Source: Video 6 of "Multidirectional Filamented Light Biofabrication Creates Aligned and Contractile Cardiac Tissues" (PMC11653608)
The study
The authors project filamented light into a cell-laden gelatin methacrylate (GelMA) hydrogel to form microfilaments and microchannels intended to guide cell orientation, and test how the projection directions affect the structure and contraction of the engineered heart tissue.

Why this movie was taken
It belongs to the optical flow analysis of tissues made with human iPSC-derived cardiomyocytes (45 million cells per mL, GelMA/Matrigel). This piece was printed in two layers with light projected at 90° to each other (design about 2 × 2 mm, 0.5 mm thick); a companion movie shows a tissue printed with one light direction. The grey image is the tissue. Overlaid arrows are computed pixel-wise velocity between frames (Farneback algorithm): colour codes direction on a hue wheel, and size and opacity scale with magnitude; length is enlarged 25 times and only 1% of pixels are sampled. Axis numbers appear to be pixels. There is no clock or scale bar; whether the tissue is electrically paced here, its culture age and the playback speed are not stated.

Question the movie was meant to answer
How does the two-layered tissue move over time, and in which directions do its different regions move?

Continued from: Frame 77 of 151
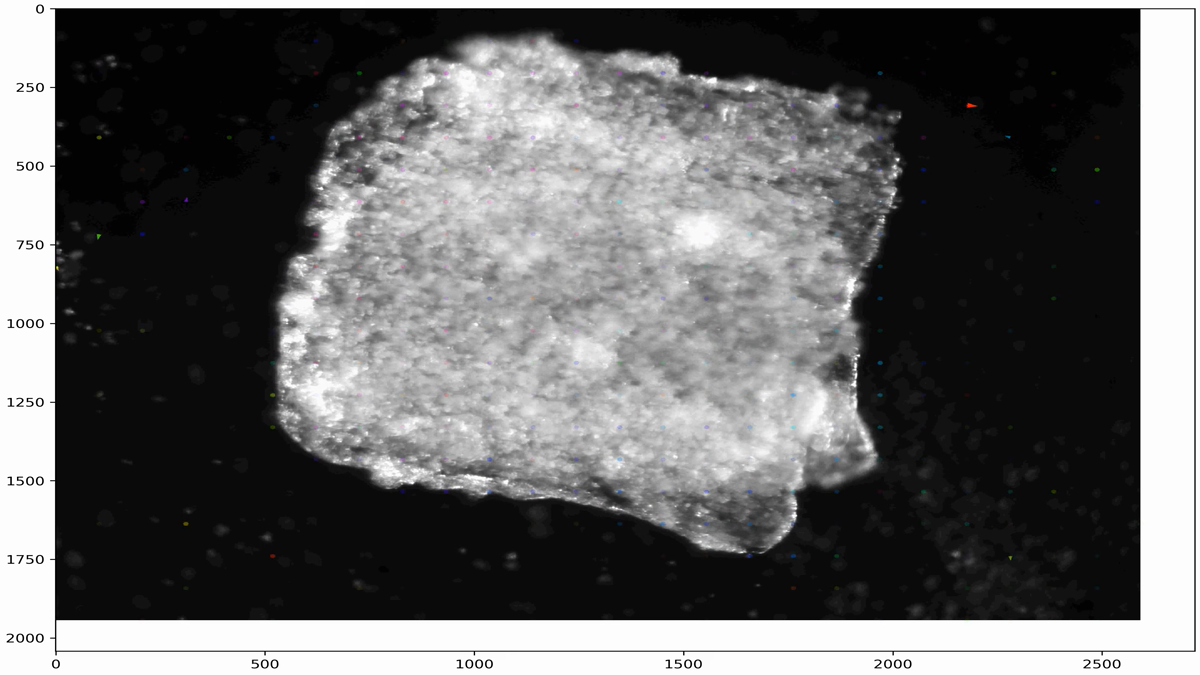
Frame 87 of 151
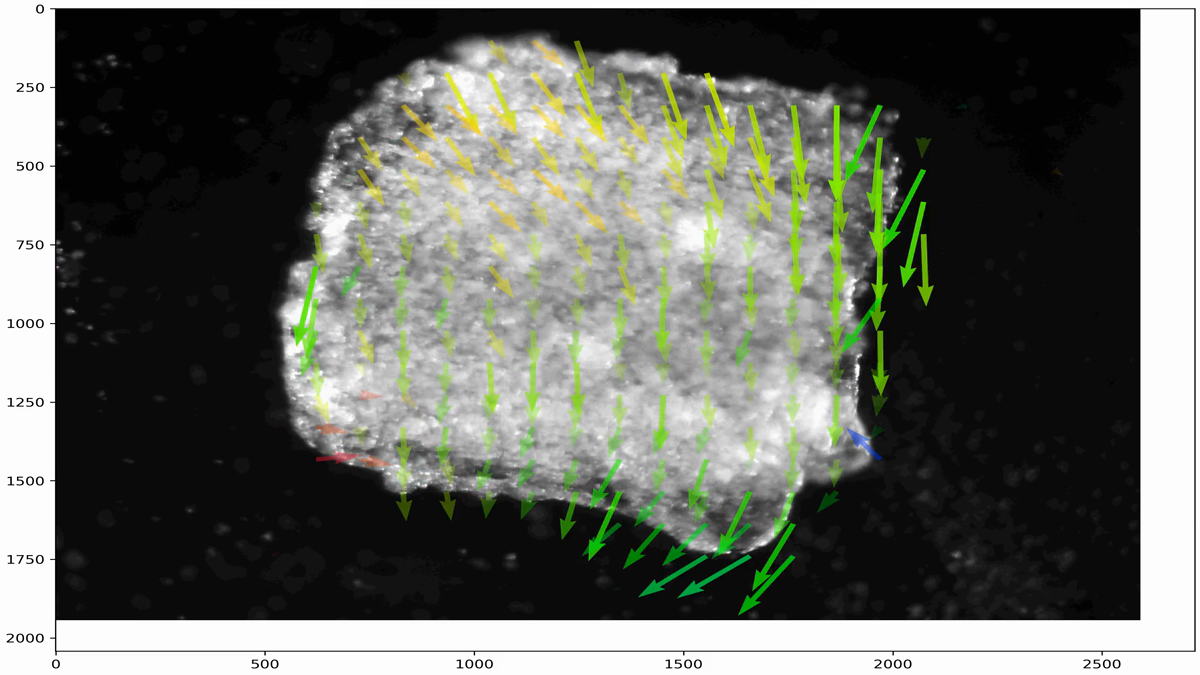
The slab fires a second beat after a long diastole. Its cardiomyocytes are quiet through frame 82, and the movement then spreads from the lower margin to the whole tissue between frames 84 and 87, presumably as an action potential releases calcium through the coupled cells.

The lower margin moves first. At frame 84 the lower lobe is pulled left and the lower-left edge right, so they converge, which suggests local shortening along this margin. Activation may start there, or a thin free edge may simply yield sooner. At 85 the tissue swings counterclockwise, as at frame 10, but only about half as far (roughly 0.6° against 1°), with little of the leftward swing of the upper part. By 87 it is pulled mainly downward, with the upper right fastest, the upper left angling rightward and the lower lobe leftward, so the twist is already clockwise.

The upper margin closes on the slower interior, giving shortening plus bulk displacement. Repetition of the swing about 75 frames later argues against chance drift and for a fixed cause: layer architecture, anchorage or activation site. Paced and spontaneous beating remain indistinguishable.

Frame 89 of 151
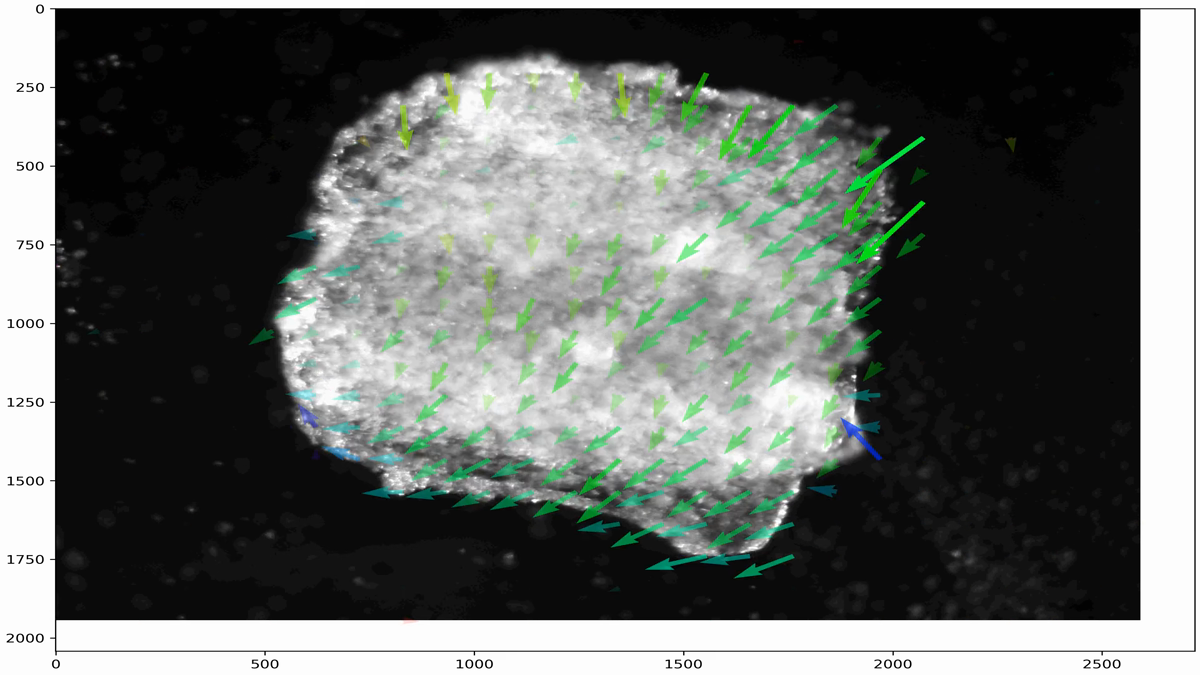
The slab is still shortening in its second beat, but the direction of pull is changing. Downward motion dominates at frame 87; a leftward component, then clearest in the lower lobe, reaches the lower margin and upper-right corner at 88 and much of the right half by 89. The upper-left interior has slowed, probably because tension there is nearing balance with stretched gel, but the upper margin above it is still coming in quickly.

The upper margin has moved inward while the flap tip hardly advances, so shortening across the surface grain recurs. The upper right also moves left toward a slower interior, which implies some local shortening along the grain. Sequential pull along both axes would fit crossed layers, and the visible layer may now contribute, but rotation about a better-held left side or tilting could mimic it. The left margin edges outward, as before, so bulging or bulk shift persists.

The slab's return to the down-left pull of frame 12 suggests a repeatable mechanical programme set by its structure, anchorage or activation route.

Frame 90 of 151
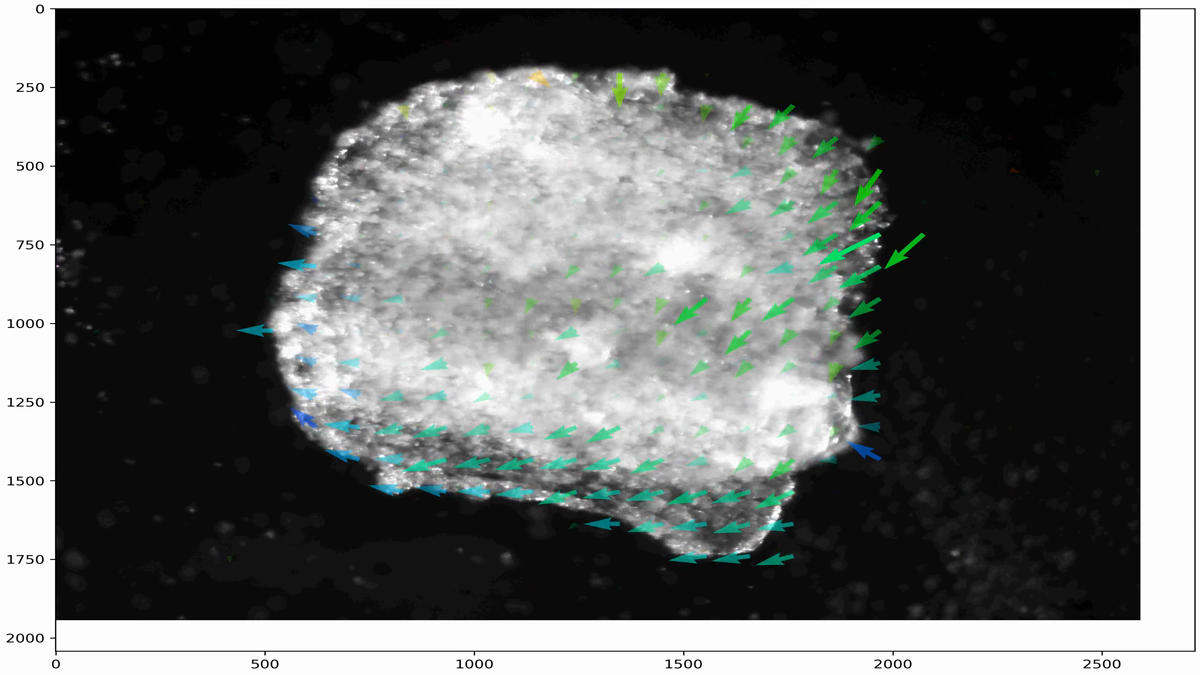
The slab is nearing the mechanical peak of its second beat. Vectors have almost vanished across the upper left and upper centre, where active tension is probably balanced by stretched gel and neighbouring tissue, while the right margin still moves down and left and the lower margin turns almost purely left. This resembles frame 15, at about the same delay after onset, so the order in which regions stop recurs from beat to beat.

The right margin closes on a slower interior, so the right side shortens along the surface grain. The left margin moves outward beside a nearly still upper centre, which a uniform drift would not produce. The left side is therefore probably being stretched or bulging as the piece shortens across the grain, although tilting could mimic this.

The motion has also become clockwise again, but around the quiet upper-left interior. That weakens my idea of a better-held left side, because the left margin itself yields.

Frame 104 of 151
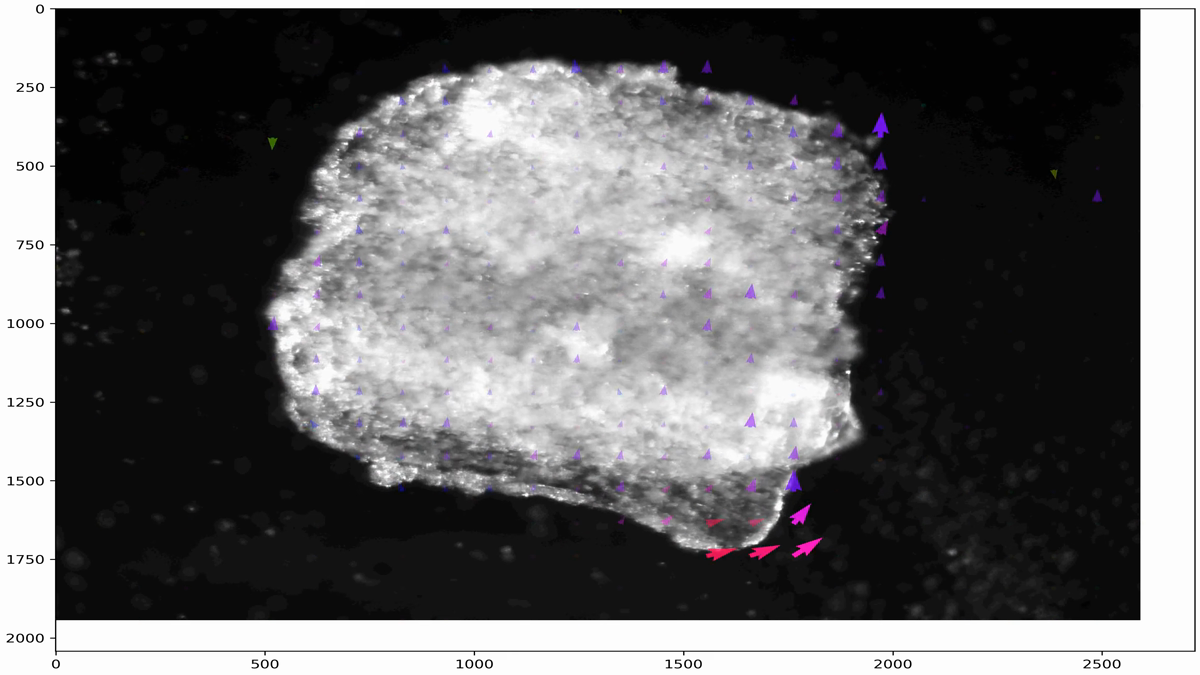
The slab completes its second contraction, holds, and begins to relax. The right third again finishes last, still moving down and left at frame 92, and by 95 the tissue is motionless, with active tension probably balancing strained gel and cells. It is again about 6% shorter across the surface grain, so the depth of contraction repeats.

Relaxation starts with the whole slab. At frame 96 nearly every region shows an upward velocity together, with the upper-right margin and flap angling rightward, as at 21–22. A slow, mostly upward creep follows at 97–103. Falling calcium and detaching cross-bridges would explain it, although much of this is bulk displacement, since the flap tip rises too. By 104 the interior has slowed further, but the flap swings right and up-right and the upper-right corner moves upward.

The flap's swing resembles the start of the second recoil at frame 31, at roughly the same delay after onset, so stepwise relaxation probably belongs to each beat. This argues against an accidental catch. Delayed release in one layer or region remains possible, as does flap mechanics. A full second recoil has yet to appear.

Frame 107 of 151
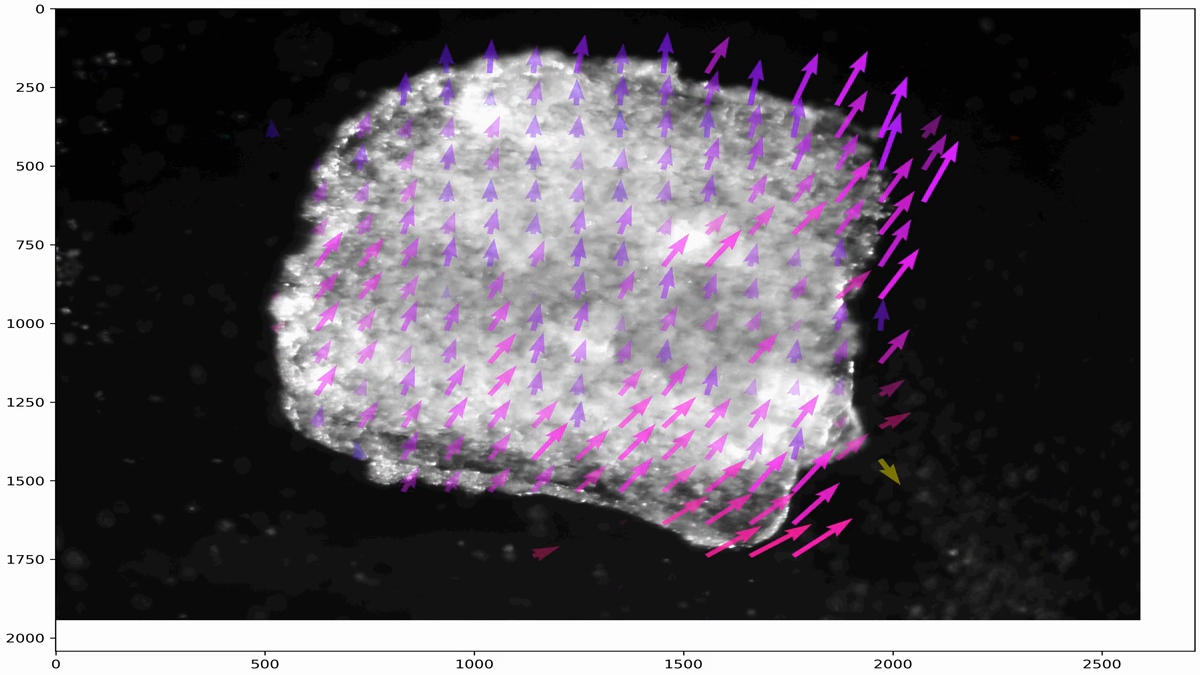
The slab now enters the second, larger recoil of its relaxation, so two-step release recurs in both recorded beats. The delay from contraction onset to whole-tissue recoil is about 22 frames in each, which makes an accidental catch very unlikely and fits falling calcium and detaching cross-bridges, though neither is measured.

The flap lets go first: at frame 105 it alone moves right beside a nearly still interior, so it re-lengthens locally. The right margin follows at 106, and by 107 nearly the whole tissue moves up and right, fastest at the upper right and along the flap. The right margin outruns the interior, implying lengthening along the surface grain, while the left margin draws in, reversing its earlier bulge. The upper margin advances more than the flap tip, but the shared motion also includes bulk displacement.

The lower margin also led this contraction, so it may activate and relax early. A thin, compliant edge could lead both too, and the slow first release at 96 involved the whole slab at once, which argues against a simple spread from one edge.

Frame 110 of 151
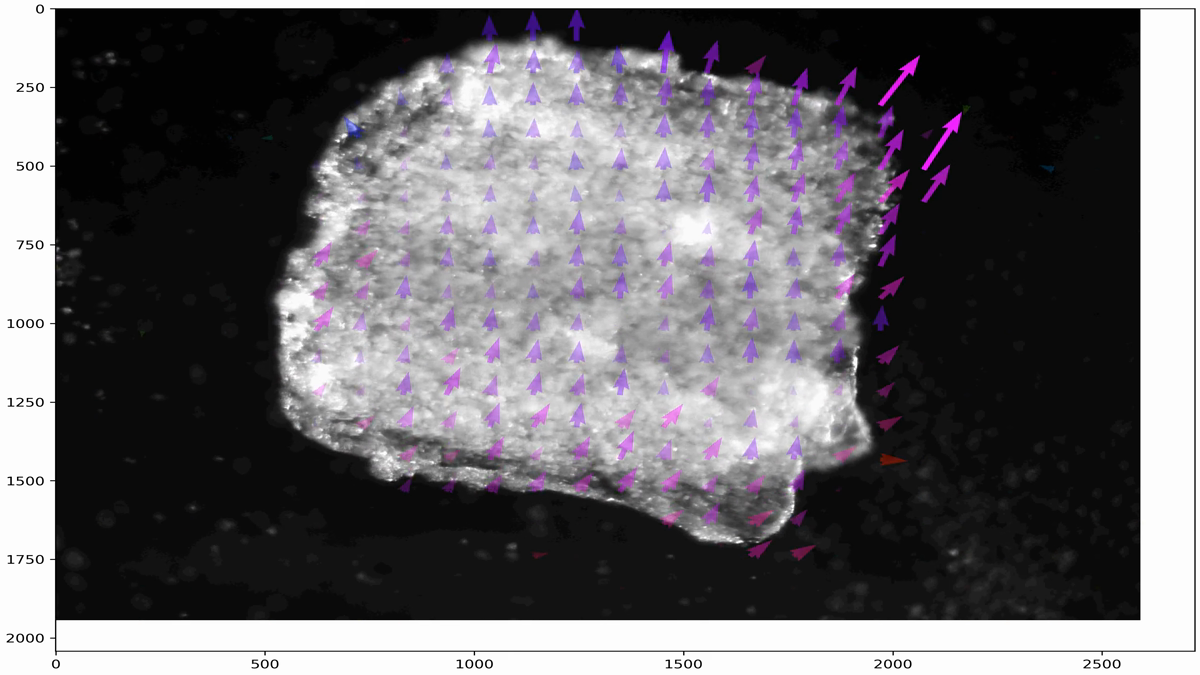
The slab sustains its main recoil through frames 107–109 and begins to slow at 110, as if most of the remaining cross-bridge tension has been released and strained gel and cells are nearing a balanced length. The upper margin advances more than the flap tip, so the tissue again re-lengthens across the surface grain while the whole piece also shifts.

The direction of release repeats too: the interior moves up and right through 108, then mostly upward at 109–110, much as at frames 32–34. The flap, which let go first, is now slower than the upper-right margin, which remains fastest and adds counterclockwise rotation. A repeated turn fits one set of fibres releasing before the other in crossed layers, but the tissue's shape and fixed anchorage could steer it equally well.

The left margin follows the right one, moving inward about half as far as the right moves outward. About half of the sideways motion is therefore bulk displacement, and the rest is modest lengthening along the grain.

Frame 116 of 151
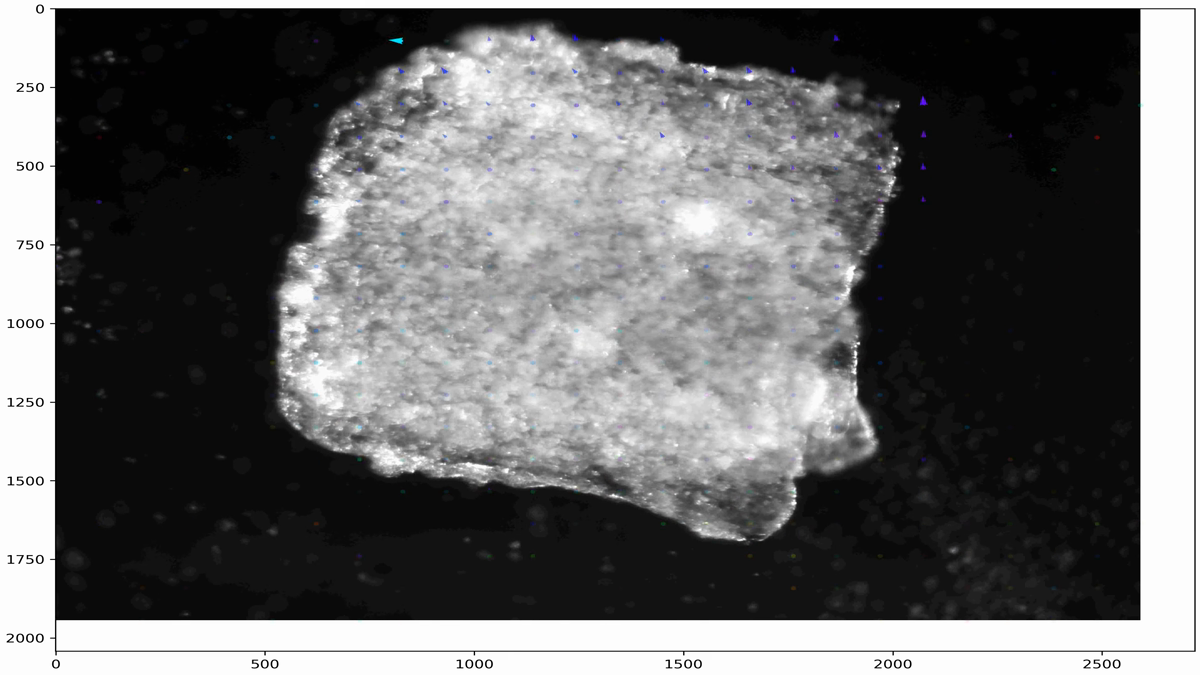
The slab finishes its second relaxation and returns to near rest, with most cross-bridge tension probably released and strained gel and cells back near a balanced length. Recoil drops sharply across the interior at frame 111, continues as a weaker upward movement at 112, and is almost gone by 113. The upper-right margin stops last, as in the first beat. The upper margin ends clearly further out while the flap tip barely rises, so the tissue has re-lengthened across the surface grain and regained its squarer outline.

Onset to near rest took about 29 frames in both beats, so duration, as well as direction and stopping order, is reproducible. The right side's rightward motion fades by 112, when the upper part turns slightly leftward, a weaker version of the turn at 35–37. Crossed layers releasing in sequence or elastic rotation could both cause it.

The faint upward creep at 115 draws no margin inward, so it is probably residual settling or sway rather than contraction.

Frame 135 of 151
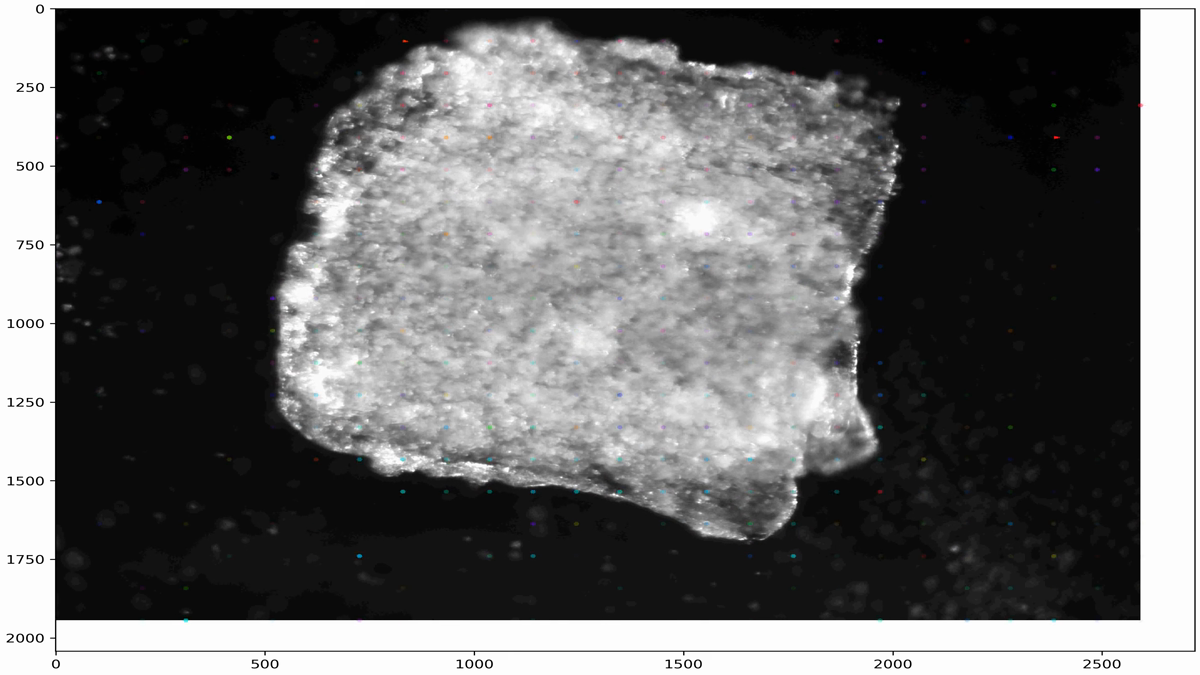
The slab is in its second diastole, resting in the squarer outline it regained after the beat, with its margins and flap essentially fixed from frame 116 to 135. The cardiomyocytes are probably repolarised again, with few cross-bridges cycling, while passive cell and gel stiffness hold the shape. No margin is drawn inward and no down-left pull appears, so no weak or early extra beat is visible. The two onsets were about 75 frames apart, so a third at that interval would fall just after the film ends, and continued quiet cannot separate pacing from spontaneous firing.

The faint creep returns as in the first diastole. The slab edges upward by about 0.2% of its length from frame 116 to 135 and slows steadily, with the right side again moving more than twice as far as the left and almost no net sideways motion. The varied directions of single faint vectors, such as the rightward ones at 132, are therefore wobble or tracking noise. The same one-way, fading course after both beats supports beat-linked viscoelastic or fluid settling.

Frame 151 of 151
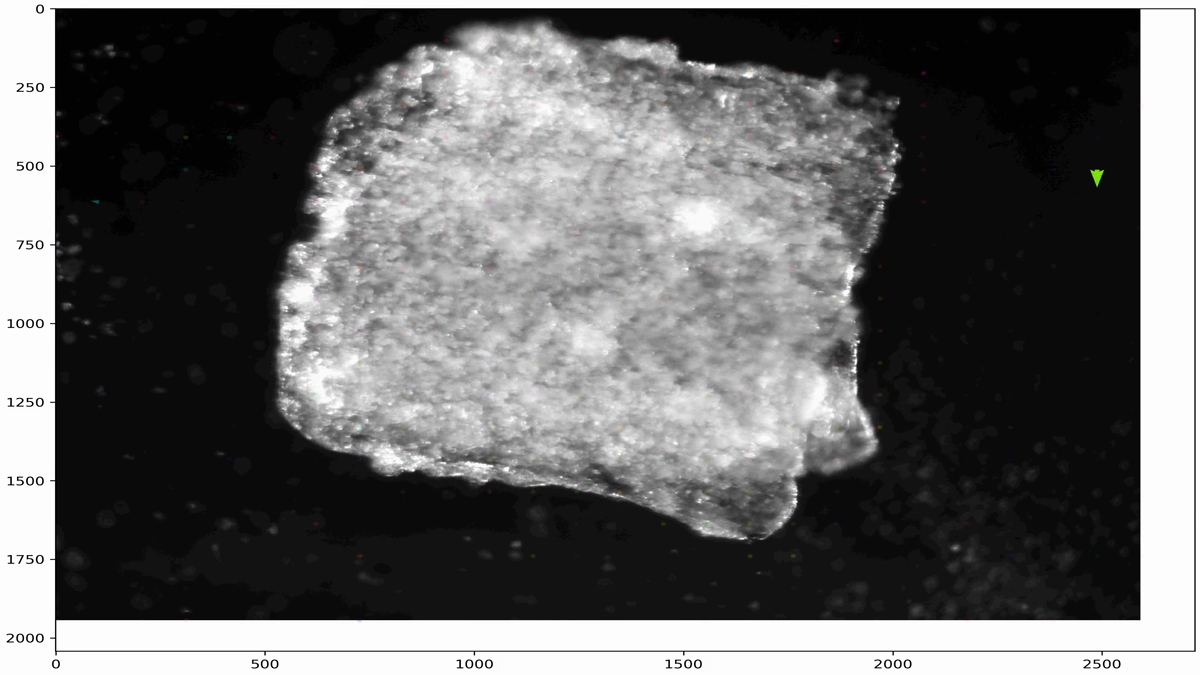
The slab stays in diastole to the end, with margins, corners and flap fixed and no inward pull. Its cardiomyocytes are probably still polarised, awaiting a third activation that the 75-frame interval would put at about frame 159, beyond the film.

The creep has almost died away: since frame 135 the slab has moved up by less than 0.1% of its length, and the directions of single faint vectors average out. The first diastole ended the same way, so the drift is probably the tail of relaxation, as slow elastic or fluid rebound.

Across two beats, the tissue swings counterclockwise, pulls down and left while turning clockwise, shortens by about 6% across the surface grain and far less along it, and recoils upward, first slowly and then fast. It also ends each beat in a new place, about 3% of its length higher. Regions differ in direction and timing, as crossed layers might produce, but geometry, tilt and uneven drag remain alternatives without the one-direction tissue for comparison.

